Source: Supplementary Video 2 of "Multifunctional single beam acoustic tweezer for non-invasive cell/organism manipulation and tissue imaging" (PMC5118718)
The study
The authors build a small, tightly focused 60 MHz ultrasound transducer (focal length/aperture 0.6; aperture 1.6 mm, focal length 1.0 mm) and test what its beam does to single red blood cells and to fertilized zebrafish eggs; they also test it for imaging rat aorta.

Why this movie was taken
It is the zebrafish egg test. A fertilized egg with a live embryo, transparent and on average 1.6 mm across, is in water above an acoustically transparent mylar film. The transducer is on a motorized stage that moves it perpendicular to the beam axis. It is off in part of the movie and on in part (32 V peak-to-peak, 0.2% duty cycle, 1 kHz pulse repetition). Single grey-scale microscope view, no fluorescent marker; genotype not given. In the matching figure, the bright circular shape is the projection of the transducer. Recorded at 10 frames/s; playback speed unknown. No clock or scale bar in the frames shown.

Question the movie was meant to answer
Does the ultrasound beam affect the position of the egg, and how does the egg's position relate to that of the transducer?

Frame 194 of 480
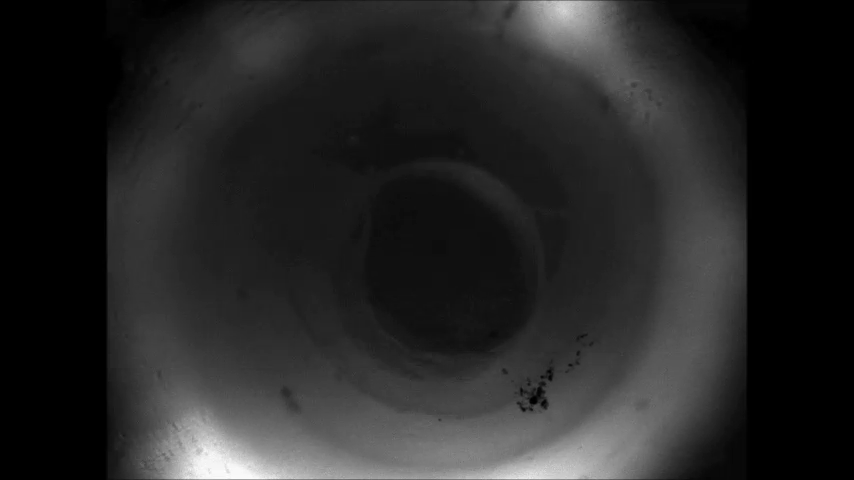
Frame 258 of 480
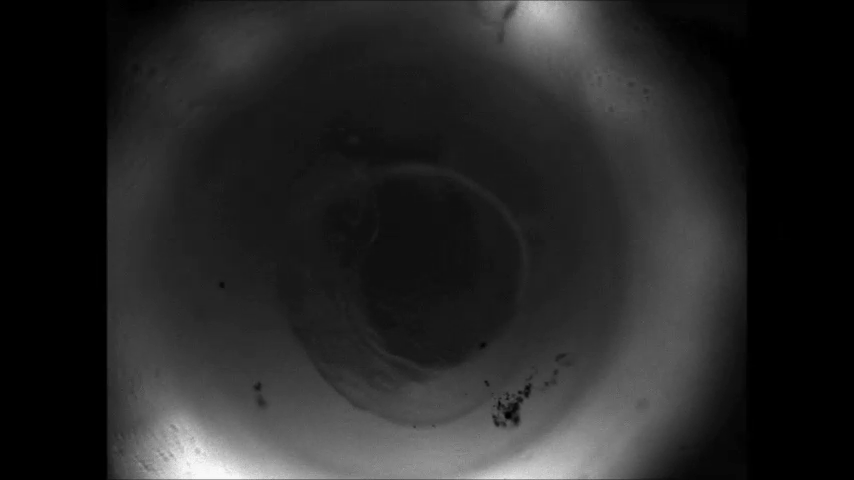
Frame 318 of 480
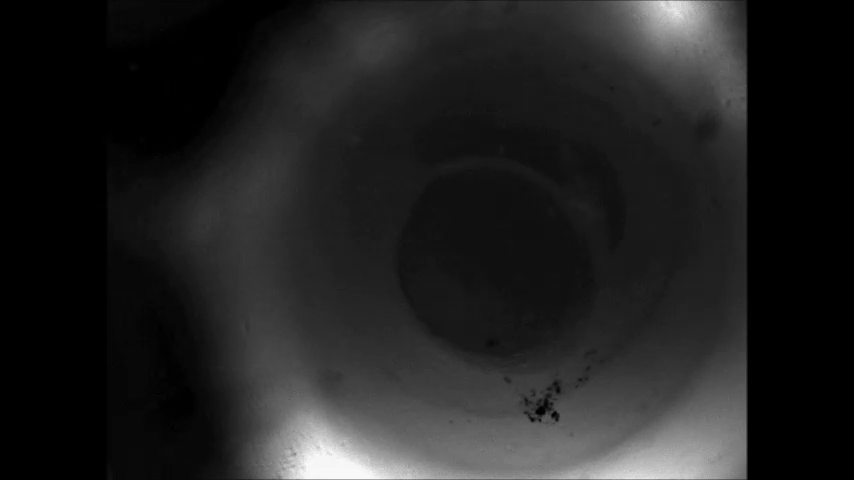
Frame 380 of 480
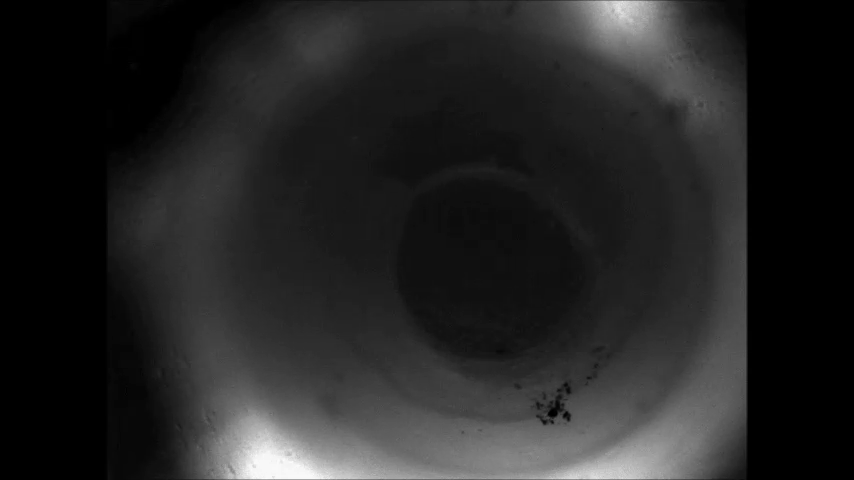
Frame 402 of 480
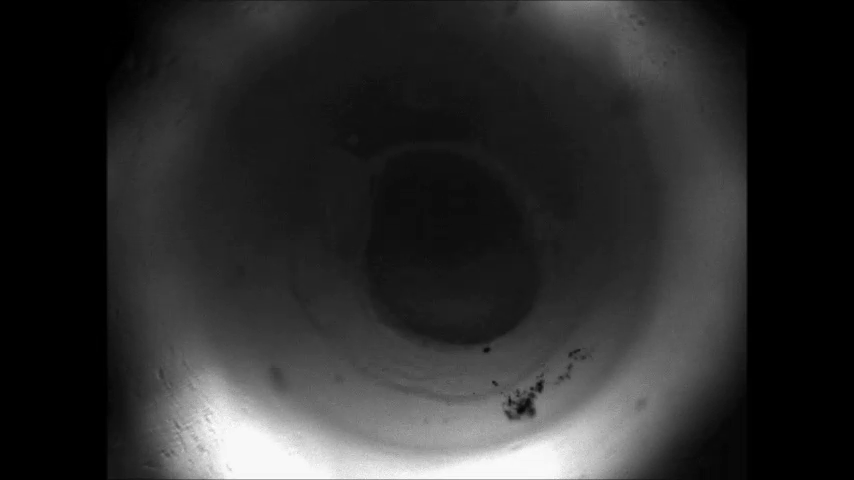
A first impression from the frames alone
The egg rolls on its support instead of being carried rigidly, so the beam may act as a contact-free way to turn an embryo. Seen: different points on the chorion travel different distances in the same move. Rim marks move most, the cluster less and the specks next to the yolk least. Marks on one side sharpen as the egg goes one way and blur as it returns (for example 217-258 against 298-318, and 406-419 against 439-446). Inference: this is what a ball rolling over a contact point does, with marks changing height through the focal plane. Trapping is usually described as moving an object's position, but here orientation changes too, which could be useful for viewing embryos from several sides. Sliding or slight lifting may contribute.

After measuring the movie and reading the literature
A trapped fish egg rolls like a ball
In the one zebrafish egg filmed, being pulled sideways under a focused ultrasound transducer made it roll over the film beneath it with little or no slip, so its orientation changed along with its position.

This is one egg in one movie, and three things it cannot show come first: what drives the motion, whether the transducer touched the egg, and whether a chosen rotation can be dialled in. No side view or beam log exists.

What is seen is clear. Marks on the shell travel unequal distances and in different directions in the same move. Before trapping they stay within about 1 px although the bright projection of the transducer shifts. A rigid body fitted in three dimensions to eleven marks, with no shape assumed, leaves 0.44 px; translation with in-plane turning leaves 2.5 px. The recovered points lie on a sphere, and its centre advances by radius times rotation, slope 1.02. In frames 150-298, 13 of 13 steps larger than 5 px agree with rolling within 15%. Synthetic eggs with 0, half and full rolling advance were told apart; a pure slide mimics the slope, so the planar misfit and the radius are needed as evidence. Marks on one flank sharpen as those on the other blur, and this reverses on return.

Later sweeps are rougher. The up-and-down sweep gives 1.04 with a 2.8 px residual, and a free fit of the right sweep failed. Tilt there is about 58 degrees, but 46-62 when one mark is left out.

The drive is inferred. The egg jumps near frame 177 with the transducer still. At frames 325-334 it stays still while the transducer moves on, then snaps forward when the transducer has nearly stopped. That looks like a pull that must overcome grip. Against it, the transducer's focal length is shorter than the stated egg diameter, and in the up sweep the centre advances only about 0.6-0.7 of the light's shift, near the half expected if a plate rolled the egg. Touch stays possible at about 15%, and streaming cannot be told from radiation force.

The yolk and embryo outline changes from round to two-lobed and back as the egg rolls, so the contents probably tilt with the shell. No internal angle was measured.

The source paper reports only that the egg moves with the transducer; Fig. 2 contains the changed outline without comment. The nearest opened work turns fish-egg-sized objects with surface waves. A dragged ball that rolls is ordinary mechanics. What is left as new is the measurement, and the caution that in this trap position and orientation are coupled.

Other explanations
1. Sliding, with apparent differences from perspective or refraction (3%). Against: planar misfit 2.5 vs 0.44 px, opposite y-shifts on the two sides, focus exchange. A synthetic pure slide also gave slope 0.98, with R of 819 px, so slope alone proves nothing; the planar misfit and R carry the case.
2. Partial slip or rotation in place (3%). Synthetic centre/roll of 0, 0.5, 1.0 gave 0.06, 0.53, 1.01; data 1.02. A synthetic 2.0 gave 1.95 but with wrong angles.
3. Egg lifted and tumbling (2%). A free sphere has no reason to match R x angle.
4. Transducer face touches and drives the egg (about 15%). For: focal length 1.0 mm is less than the stated 1.6 mm egg, so clearance is doubtful. A ball between still film and moving plate advances half the plate's travel. Ratios found: 203-230 0.82; 244-284 about 0.99; 298-345 about 1.0, but 0.6-1.1 on leaving out a mark; up sweep 402-416 about 0.68 and 416-446 about 0.60, from a rough light-peak position. The up-sweep values speak against 1:1 following and nearer to touch. Against: no egg motion with off-phase transducer moves, lag-then-snap, and jumps with the transducer still. A height change between off and on cannot be excluded.
5. Streaming drag instead of radiation force: also gives rolling; cannot tell.

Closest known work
Nearest, opened: PMC11519341, movable surface-wave tweezers, 2024: out-of-plane rotation of biological targets up to over 1000 um, zebrafish eggs among the targets, with an egg movie (not seen). Same: moving an acoustic field turns egg-sized objects. Differs: standing surface waves give the torque; no rolling-contact measurement in the passages read. Left as new: a measured, nearly slip-free roll of one egg in a single-beam tweezer.
PMC7892888 (opened in part): acoustic streaming spins larvae and the yolk inside a 0-day chorion.
PMC6261998 (opened in part): magnetic beads turn embryos inside the chorion.
PMC4788601 (opened in part): single-beam tweezer over mylar, film support counted, friction disregarded, 10 um bead.
PMC9708833, PMC5626690 (abstracts only): magnetic-acoustic rolling along walls.
PMC5118718: the source.

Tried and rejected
Failed tracks not used: yolk speck in the second tracker, far marks after about frame 320, fixed bright spot outside about 133-325. Free 3D fit of the right sweep failed; replaced by pose-only fit, itself uncertain by leave-one-out. One script printed nothing, rerun lighter. Transducer mark matching is weak in many frames; light peaks used there. Dropped from my first draft: a firm 58 degrees and a firm 1:1 following of the transducer, both weakened by a check. Whether the dark ring is the chorion edge was left open.

